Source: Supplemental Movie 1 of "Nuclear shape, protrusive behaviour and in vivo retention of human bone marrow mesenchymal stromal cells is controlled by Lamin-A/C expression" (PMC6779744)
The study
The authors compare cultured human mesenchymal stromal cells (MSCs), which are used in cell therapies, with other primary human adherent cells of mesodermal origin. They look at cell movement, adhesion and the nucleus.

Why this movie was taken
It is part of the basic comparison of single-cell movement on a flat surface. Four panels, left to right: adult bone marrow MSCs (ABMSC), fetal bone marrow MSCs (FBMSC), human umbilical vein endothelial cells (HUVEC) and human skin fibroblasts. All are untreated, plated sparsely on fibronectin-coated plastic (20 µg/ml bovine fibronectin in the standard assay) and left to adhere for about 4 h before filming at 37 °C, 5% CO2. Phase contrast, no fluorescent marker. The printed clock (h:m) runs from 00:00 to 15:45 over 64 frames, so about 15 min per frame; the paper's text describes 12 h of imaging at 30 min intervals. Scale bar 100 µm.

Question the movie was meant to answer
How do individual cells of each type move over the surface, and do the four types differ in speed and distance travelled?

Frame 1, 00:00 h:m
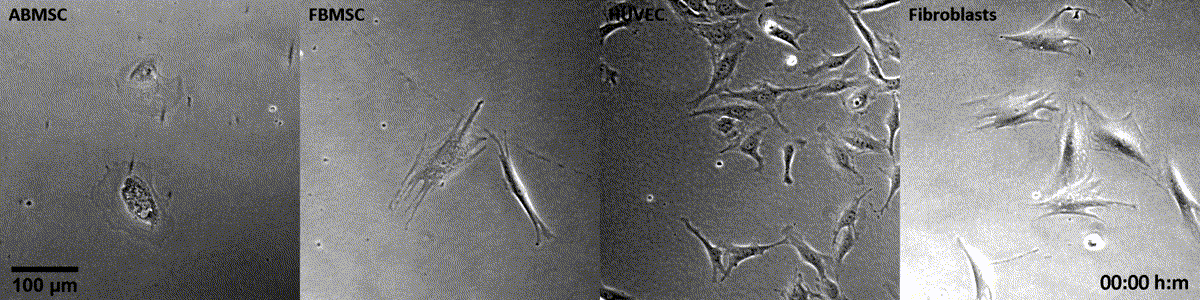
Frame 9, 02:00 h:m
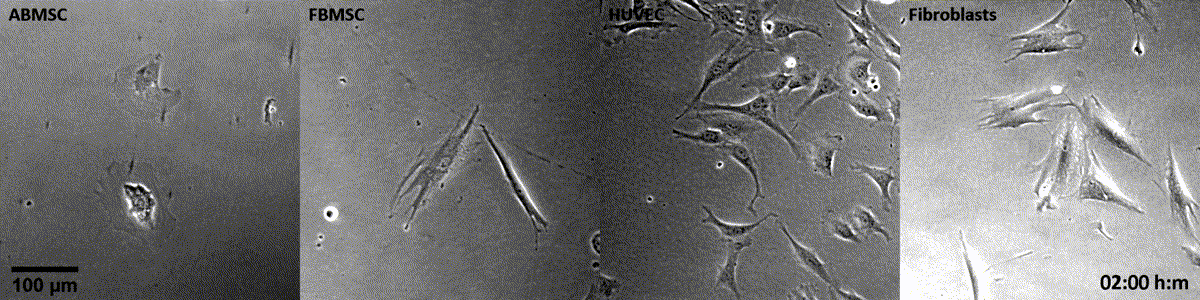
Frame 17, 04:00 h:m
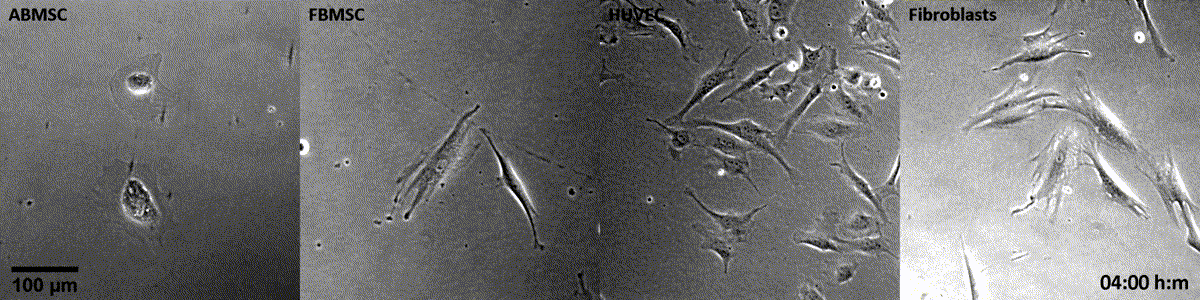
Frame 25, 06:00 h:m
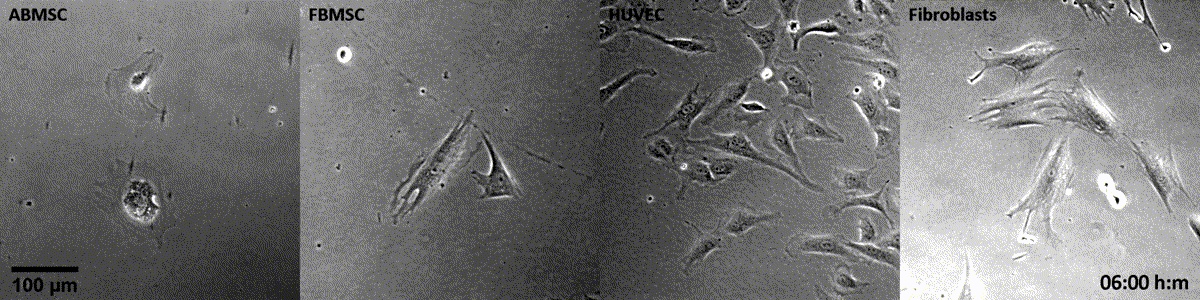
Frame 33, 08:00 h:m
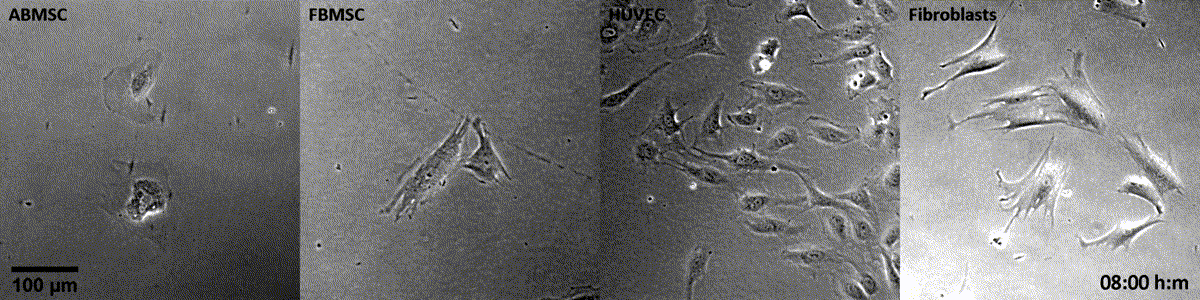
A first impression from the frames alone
Fetal MSC switches from a long stationary state to sustained travel, so lag and speed may be separate traits. Seen: this cell reshapes near its starting place for about six hours, creeps, then keeps one course from about 10:00 to the end at a pace similar to many fibroblasts. Both adult MSCs stay in place throughout. Known: an average over a whole track mixes waiting time with speed while moving. Inference: slow MSCs may be cells that polarise late or rarely, not cells that crawl slowly, and the adult cells may still be in the waiting state at 15:45. This rests on one switching cell, so it is a hypothesis.

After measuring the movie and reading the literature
Late-moving fetal cell follows a surface line
One fetal bone marrow cell sits still for about four hours, creeps, and then travels, but its long run begins after its front reaches a line already on the plate, and one fibroblast in the same movie also waits before running, so the movie does not show that slow stem cells are simply late starters.

What cannot be tested comes first. The claim that waiting time and speed are separate MSC traits needs many cells with both states; this movie has one switching MSC (1 of 2 fetal, 0 of 2 adult), and the paper's only other movie is not a time-lapse. Nor can one cell prove that a line on the plate caused its run.

The observation is real, with changes. The smaller fetal MSC is already elongated at the start and its centroid moves under 10 µm in the first four hours. It then creeps at 0.2-0.3 µm/min, bursts at 0.91 over frames 45-49, and continues at about 0.3-0.6, covering 175 µm from frame 41 to 64. Fixed debris moves 0.2 px, so this is not drift. The two adult cells finish 18 and 20 µm from their start. The lag is nearer four hours than six, and the course is graded rather than two clean states.

A faint static line, there before the run, crosses the fetal panel. Its upper-left arm lies at 38°. The cell creeps at 67°; its front is first clearly on this arm at frame 41; between frames 45 and 49 its axis swings round, the nucleus crosses the line, and it then travels at 42°, 4-10 µm from the line. The likeliest account is contact guidance, perhaps with earlier hindrance by the neighbour it repeatedly touches. Several measurements cut against this as the trigger: creeping began about six hours before the front was on that arm, the upper process lay near the bend early without a run, and speed stayed at 0.31 for the first hour on the line. So the line explains the course better than the timing.

Lag followed by travel is not special to MSCs: 1 of 2 tracked fibroblasts moves at 0.05 µm/min for almost four hours, then 0.22, then 0.47. That similar running speed fits the first reader's idea, but it is one cell against one.

The source paper reports whole-track means and maximum distance. Figure S1A shows fetal cells as short tangles beside a few long excursions, without time. The point that averages mix waiting with speed is therefore fair, but not new: rest and run states with separate lifetimes and speed were measured in mesenchymal cancer cells (PMC4886529), and MSCs are known to move faster and more directionally on narrow fibronectin lines (PMC4198140).

Conclusion: a true but ordinary event in one cell, confounded by a line and a neighbour. Whether adult MSCs are waiting or intrinsically slow is open; the authors' existing tracks could answer it.

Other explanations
1. Intrinsic MSC waiting state followed by a run at near-fibroblast speed, probability 0.2. For: real lag; run of 0.51 µm/min close to the running fibroblast's 0.47; creeping starts before the line is reached. Against: graded speeds, not two levels; 1 of 2 fetal cells and 0 of 2 adults; line and neighbour confound it; 1 of 2 tracked fibroblasts has a comparable lag.
2. Release from a neighbour (contact inhibition), 0.3, overlapping with the best explanation. For: repeated contacts of processes with the larger cell in frames 2-4, 12, 20 and 26-32, and the run follows passage of the neighbour's tip at frames 41-47. Against: contacts are intermittent and the cell does not leave when they lapse (frames 6-10, 14-18); a thin connection persists in frames 49-52 while it runs.
3. Late spreading after plating, 0.1. Against: already elongated at frame 1.
4. Drift, splice or focus artefact, under 0.02: debris fixed, inter-frame change steady.
5. Adult MSCs still waiting: cannot be told. The upper adult cell has a broad fan-like lamellipodium from about frame 25 yet does not travel, weakly against a simple lack of protrusion (1 of 2 adults).

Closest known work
Nearest, PMC4886529 (opened passages): MDA-MB-436 cells on fibronectin ring lanes alternate rest and run states, with separate lifetimes (run 13.6 h, rest 6.5 h) and run speed about 30 µm/h (0.5 µm/min). Same idea and analysis as proposed; differs in being a cancer line on 1D lanes. 
PMC4198140 (opened passages): MSCs migrate faster on fibronectin lines (0.66 µm/min at 10 µm) than on homogeneous fibronectin (0.43), with directionality set by the pattern; engineered lines, not an accidental one. 
PMC11062138 (opened passages): review of spread and moving states and of motile fraction differing between cell lines. 
PMC11538215 (opened passages): adipose hMSCs split into migratory and non-migratory fractions with different speed; separates cells, not states in time. 
PMC5662575, PMC5394287 (abstracts only): contact guidance by aligned features. 
PMC6779744 (source, opened): does not separate lag from speed. 
Left as new: only whether fetal and adult MSCs differ in waiting time rather than running speed, which is untested here.

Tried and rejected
Frame-difference energy per panel was dominated by dithering noise. Median projection was spoiled by dithering; means worked. Nucleolus auto-track slipped onto edges in 11 frames, corrected by eye. Nucleus is hidden in frames 1-20, so centroid used. Body axis unreliable before frame 34. The front trace has outliers (frame 55) and a noisy threshold; only the step at frame 41 and the overall trend are used. Static-mark check in the other panels: no comparable long line seen in ABMSC or HUVEC, fibroblast panel unclear because cells overlap it. No two-state model was fitted: one switching MSC cannot support it.

